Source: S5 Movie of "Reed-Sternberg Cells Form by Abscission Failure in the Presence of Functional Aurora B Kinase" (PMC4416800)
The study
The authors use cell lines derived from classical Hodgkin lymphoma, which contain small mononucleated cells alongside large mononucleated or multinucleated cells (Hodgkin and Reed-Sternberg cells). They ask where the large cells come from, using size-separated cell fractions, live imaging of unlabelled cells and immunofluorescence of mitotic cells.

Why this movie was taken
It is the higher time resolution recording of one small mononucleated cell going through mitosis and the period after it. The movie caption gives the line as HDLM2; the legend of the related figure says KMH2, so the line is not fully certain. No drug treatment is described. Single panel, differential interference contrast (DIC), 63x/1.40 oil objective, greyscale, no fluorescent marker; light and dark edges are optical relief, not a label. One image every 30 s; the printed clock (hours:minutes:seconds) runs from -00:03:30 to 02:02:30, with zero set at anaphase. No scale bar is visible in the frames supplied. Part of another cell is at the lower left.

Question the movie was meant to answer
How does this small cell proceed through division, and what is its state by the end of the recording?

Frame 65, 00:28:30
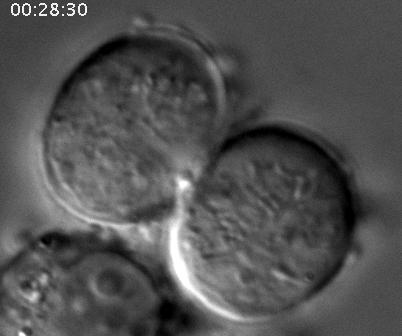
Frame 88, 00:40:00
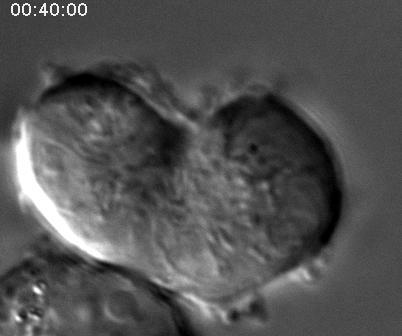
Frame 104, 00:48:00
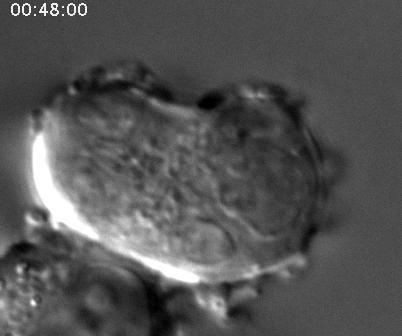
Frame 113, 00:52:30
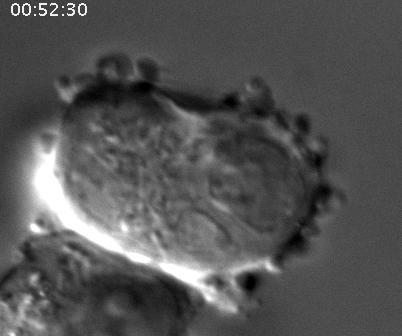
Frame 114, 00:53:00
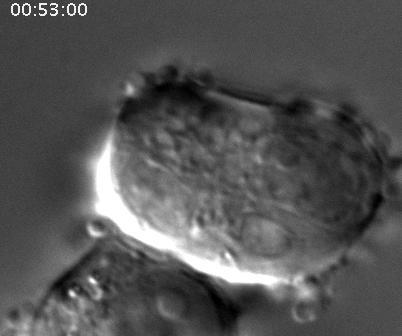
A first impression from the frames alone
The third nucleus-like compartment is already outlined as the daughters reunite. Frames: a curved contour lies just on the far-daughter side of the old border at 39.5-40 min, while that border is disappearing. A smooth patch in the same part of the far daughter may already be present at 32.5 min, though this is uncertain. The contour becomes a small oval by about 47-52 min. Inference: if the compartment predates reunion, the extra nucleus or lobe was made by chromosome segregation or envelope assembly in one daughter, not by merging. Cytokinesis failure alone predicts two nuclei, so a separate third one would mean a second error in the same division, perhaps with a shared cause such as chromatin in the midzone. The alternatives are a lobe of the far nucleus or a vacuole.

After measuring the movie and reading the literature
Extra nucleus-like body forms before daughter cells rejoin
In one filmed Hodgkin lymphoma cell that splits and then rejoins, a third small nucleus-like body is already outlined inside one daughter several minutes (at least 2, probably about 8) before the wall between the daughters visibly opens, so the rejoining probably did not create it.

First, what could not be tested: there is no DNA or lamin marker, no depth series, no membrane marker and only one usable cell. The claim below is about the order of events in that one cell (1 of 1), not about Hodgkin cells in general.

The cell divides, its daughters round up as two spheres joined by a thin bridge, and about 38 minutes after anaphase they flow back together. The end state is called binucleated, yet this cell shows three nucleus-like compartments in the imaged plane. When did the third appear?

It was there before the border visibly opened. Followed backward, the oval seen at 47-52 min becomes a lens-shaped outline in the lower part of the far daughter by 30.0 min. The boundary looks continuous through 37.5 min and first opens at 38.5 min. The frames first cited, 39.5-40 min, are therefore too late to prove the order. A contour test supports it unevenly: of six traced frames before opening, two (34.5, 36.0 min) beat all 60 fitted curves placed elsewhere, one (30.0 min) is at the 98th percentile, and three (32.0-33.5 min) fall at the 85th-92nd. The first trace also passes in two of three untraced frames, and in none of ten earlier ones. The firm lead is 2.5-4 minutes and the probable lead about eight. Two other measures gave no support but also failed on the obvious oval; tracing was done with hindsight.

So merging probably did not make the compartment. What it is remains inference. The far daughter also holds the area that becomes its main nucleus, and by 47-56 min cytoplasm separates the two. The oval persists for more than an hour and later shows nucleolus-like spots. A small nucleus is likelier than a vacuole, but one horseshoe nucleus cut twice by the focal plane is a serious rival, since telophase material here looked arc-shaped.

A possible cause is in the source paper: Fig 1E marks chromosomal bridges in this cell at 2 min, and a strand runs through the furrow toward the far daughter's lower part at 4-5.5 min. I could not connect it to the oval across 10-30 min. The authors ask whether bridges cause abscission failure but mention no third compartment.

Bridge-induced furrow regression is established in human mammary cells (PMC3343085). This is a new case of a known kind. The other movies neither repeat nor exclude it. What is left as new is the order: third outline first, reunion second.

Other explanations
1. A lobe of one horseshoe-shaped far nucleus cut twice by the focal plane (about 0.25-0.3). For: telophase material looked arc-shaped at 9-10 min; single optical plane. Against: distinct closed rim and intervening cytoplasm at 47-56 min and later. It too predates reunion, so timing does not separate it from an extra nucleus.
2. Vacuole or other organelle (about 0.1). For: no DNA label. Against: nucleus-like smooth interior, low relief, lasts over an hour, nucleolus-like spots later.
3. Made by the merger, for example part of the near nucleus moving across (under 0.05). Against: outlined before the border opens. For: reunion is timed by eye only.
4. Chance contour in granular cytoplasm, for the pre-opening frames (about 0.05). For: frames 71-75 are weak and tracing was done with hindsight. Against: frames 77 and 80 beat all nulls, and 2 of 3 untraced frames pass.
5. Compartment of the near daughter overlapping in depth (under 0.05). Against: it stays inside the far daughter's rim while both rotate.

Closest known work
Nearest opened: PMC3343085 (passages): in human mammary cells, live imaging shows anaphase bridges in the cleavage plane causing furrow regression and binucleation at 4.6-12 h. Same: bridge plus cytokinesis failure in one division, with DNA evidence. Differs: cell type, later timing, no extra nucleus tracked in the passages read. Left as new here: only the order, a third nucleus-like outline in one daughter before reunion, in 1 Hodgkin-line cell.
PMC4416800 (opened; source): same cell, bridges and furrow regression; no third compartment.
PMC5432067 (passages): says multinucleated Reed-Sternberg cells arise by incomplete cytokinesis and re-fusion of tethered sisters; the passages do not address when an extra nucleus forms.
PMC11545283 (passages): review; Reed-Sternberg nuclei often linked by internuclear DNA bridges, breakage-bridge-fusion cycles.
Rengstl 2013, PMC3870723: tried, not in the open collection; the most likely place for an earlier example, unread.
PMC8699595, PMC8160109 (not opened; search openings only): unresolved bridges can lead to cytokinesis failure or micronuclei.

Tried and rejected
Local texture as a marker of nucleoplasm: tracked discs gave 0.72-1.75 of the cytoplasm median with no consistent separation, and it also failed on the obvious oval at 47-52 min; uninformative. Automatic arc search: no support. The target was often outside the search zone (score -9); where scored before opening it was at or below the 25th percentile (frames 68, 73, 75, 77, 80), with the 90th at frame 84. Only frames 106 and 109 of three positive controls passed (frame 103 55th), so the test was judged invalid, but its result is against the reading. The later contour test was designed after these two failed and uses traces made with hindsight. Angular texture kymograph: dominated by granules and the rim near the division border. Earlier onset: smooth areas by eye at 27-28 min, but the edge test finds nothing before frame 68, so none is claimed. Continuity from the anaphase strand to the oval was not established.

